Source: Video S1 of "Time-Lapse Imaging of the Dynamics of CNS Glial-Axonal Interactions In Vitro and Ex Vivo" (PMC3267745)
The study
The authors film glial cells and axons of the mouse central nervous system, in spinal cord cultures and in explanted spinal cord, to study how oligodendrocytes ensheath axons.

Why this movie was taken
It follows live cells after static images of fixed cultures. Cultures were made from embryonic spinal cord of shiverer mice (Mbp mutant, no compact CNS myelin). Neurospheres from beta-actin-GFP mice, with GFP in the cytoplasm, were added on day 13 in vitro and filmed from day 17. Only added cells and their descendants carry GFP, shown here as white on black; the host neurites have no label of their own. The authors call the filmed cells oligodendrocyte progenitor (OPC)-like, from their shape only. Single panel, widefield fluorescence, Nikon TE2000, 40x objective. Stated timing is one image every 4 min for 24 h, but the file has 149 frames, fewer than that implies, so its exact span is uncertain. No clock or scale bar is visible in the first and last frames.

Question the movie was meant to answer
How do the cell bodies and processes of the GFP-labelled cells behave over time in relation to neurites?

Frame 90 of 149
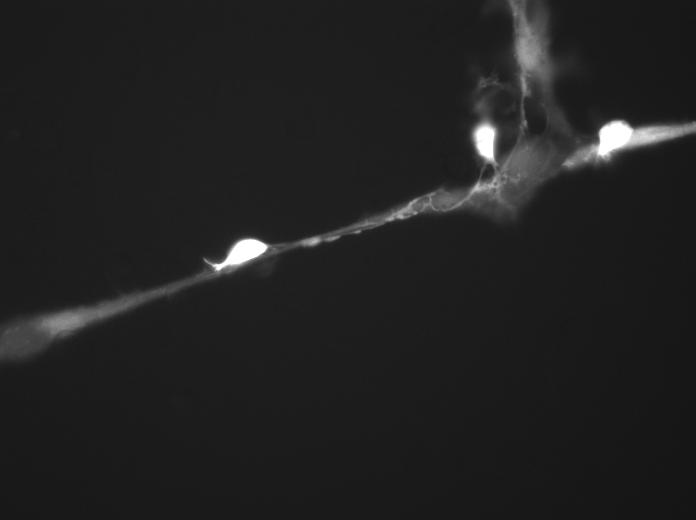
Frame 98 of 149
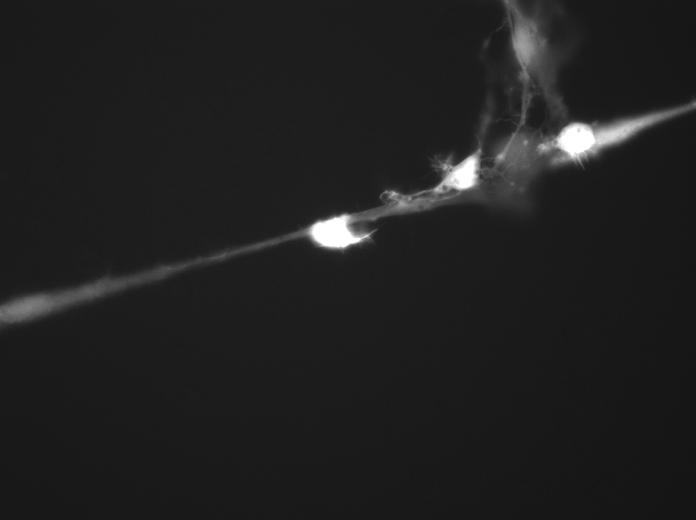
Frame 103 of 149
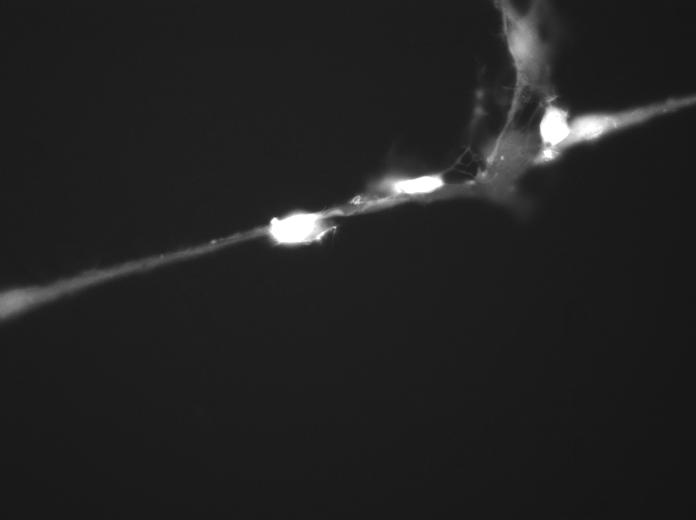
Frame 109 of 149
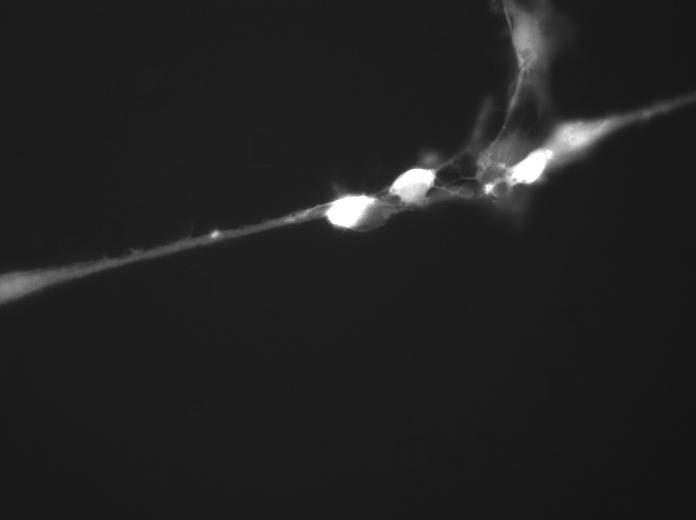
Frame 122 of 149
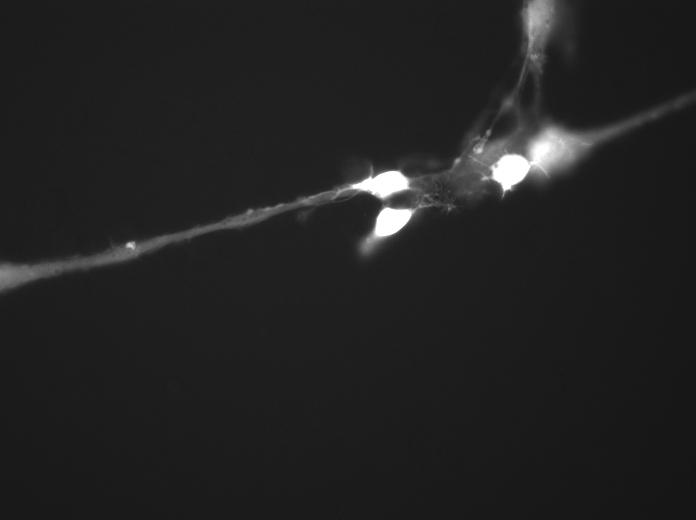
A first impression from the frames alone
An isolated knob travels one way along the bundle away from its probable parent cell. Seen: a compact bright knob is present on the tract behind the spindle cell by about 102-106. It stays nearly in place to 110, then shifts steadily toward the lower cluster through 126 and more slowly to 149, while the somata stay near the upper cluster. Notes 16 and 17 recorded it but left its nature open. Its early place is near where the spindle cell's hooked foot gripped the tract at 90, although tissue shift makes this match approximate. Unlike the somata, it shows no clear reversal. Inference: it may be a shed cytoplasm-containing fragment moving by itself, a fragment taken up or carried by a neurite, or the tip of a process too thin to see. Established: oligodendrocytes can pass vesicles to neurons, but this knob may be much larger than such vesicles.

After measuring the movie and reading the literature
Tiny bead hops along a sliding nerve bundle
In one movie, one bead about a thousandth of a millimetre wide appears where a migrating glia-like cell withdrew its process; it then shifts along the nerve-fibre bundle, partly because the bundle slides and partly in two quick hops of unknown cause.

One knob in one movie: that is the whole sample. Whether it is severed, and whether it lies inside or outside a neurite, cannot be tested here, because nothing was bleached and the neurites are unlabelled.

The knob is real. At frames 103-104 a row of small beads lies on the tract toward the spindle cell's soma; at 105 there is one blob, and from 106 a sharp knob with a visibly bare gap to the withdrawing cell. This fits a thin trailing process that beaded and left a piece behind. The hooked foot of frame 90 is not a supported source, since the tract is bare at 97-100. The knob is about 1 um wide and shows no steady loss of signal over 43 frames, about 2.9 h. Its peak brightened just after isolation, so continued supply through an unseen thread remains possible; Video S2 shows beads on a thread that nearly disappears yet stays joined.

Its one-way travel is a mixture. The net shift is 167 px. From 105 to 119 a neighbouring filament accounts for about a third of 85 px; the remaining 57 px (9 um) is movement relative to that filament, chiefly in two hops at 113-114 and 117-119, with a backslip at 108-110. Over 119-122 a second protrusion moves with the knob. Later the tract to the right also slides the same way, so the remaining travel is probably carriage, but no clean nearby mark proves it. Against simple carriage, a mark to the left hardly moves from 113 to 131, and the small dot to the right moves faster than the knob. The bundle is deforming, not shifting as one body. The filaments were marked by hand and their spacing is not perfectly constant.

The first hop ends at a filament base, and both then move together to 117. Capture by a filopodium would explain that, but it happened once. At 124-127 the knob is drawn into a branched shape, so it is soft, alive or still attached. Transport inside a neurite is unlikely because the knob stands outside the tract.

None of the four other movies opened shows an equal case. Fig. 3 skips the interval, and the passages read do not mention the knob. Migrating cells are known to leave such remnants, including migrasomes from astrocytes. What is left as new is one shape-identified OPC-like example with two unexplained hops: a modest case of a known kind.

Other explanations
(1) Swelling or tip of a process still joined to the soma or to a dim GFP cell on the tract (about 25%). For: GFP-positive tract can mask a thread; S2 beads are joined by threads that nearly vanish; brightness rises after apparent isolation; branched shape at 124-127. Against: bright soma threads are visible elsewhere (frame 115) but not in the gap.
(2) Unrelated GFP debris landing on the tract (about 12%). Against: bead row in place just before.
(3) Fragment inside a neurite, moved by transport (about 3%). Against: stands outside the tract at 106-107; hops average about 0.02 um/s, though 4 min sampling could hide faster motion.
Separate question, cause of the hops: pulling by a filopodium-like filament (about 35%). For: at 114 the knob is at the base of F1 and stays with it to 117; filaments stand at the knob at 130-136. Against: one capture only, the second hop leaves F1. Local tract contraction or rolling is equally open.
Pure stage drift is excluded: the knob moves relative to tract marks and somata.

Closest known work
Nearest opened: PMC12651897, astrocyte retraction fibres and migrasomes. Same: vesicles left behind by a migrating glial cell. Differs: cell type, dish culture without a neurite bundle in the passages read, molecular identification, no hops reported there.
Source PMC3267745 (opened): moving membrane bubble of Video S3; larger, farnesylated GFP, continuous with sheath-like membrane.
Abstracts only: PMC9950420, PMC10397319 (migrasomes form on retraction fibres); PMC3706306 (oligodendrocyte exosomes to neurons); PMC3648797 (migrating OPC volume changes).
Left as new: a single example on a CNS bundle from an OPC-like cell, identity by shape only, with two hops. Searches 27-31 and 38 showed no title or abstract reporting this in oligodendrocyte-lineage cells, a limited search.

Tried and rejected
Frame-to-frame texture correlation beside the knob: 0.13-0.65 with weak peaks, while the method followed the knob itself in most frames; uninformative about tract flow, so not used. Local swelling under the knob from 119: within 10 px of the knob, but contaminated by knob light, so not independent. Frame-90 foot as source: bare tract at 97-100. Continuous one-way self-propulsion: against it are F1/F2 motion, backslip and reversals. Loss of GFP after isolation: no steady decline. Not run: a planted faint thread to set the detection limit.

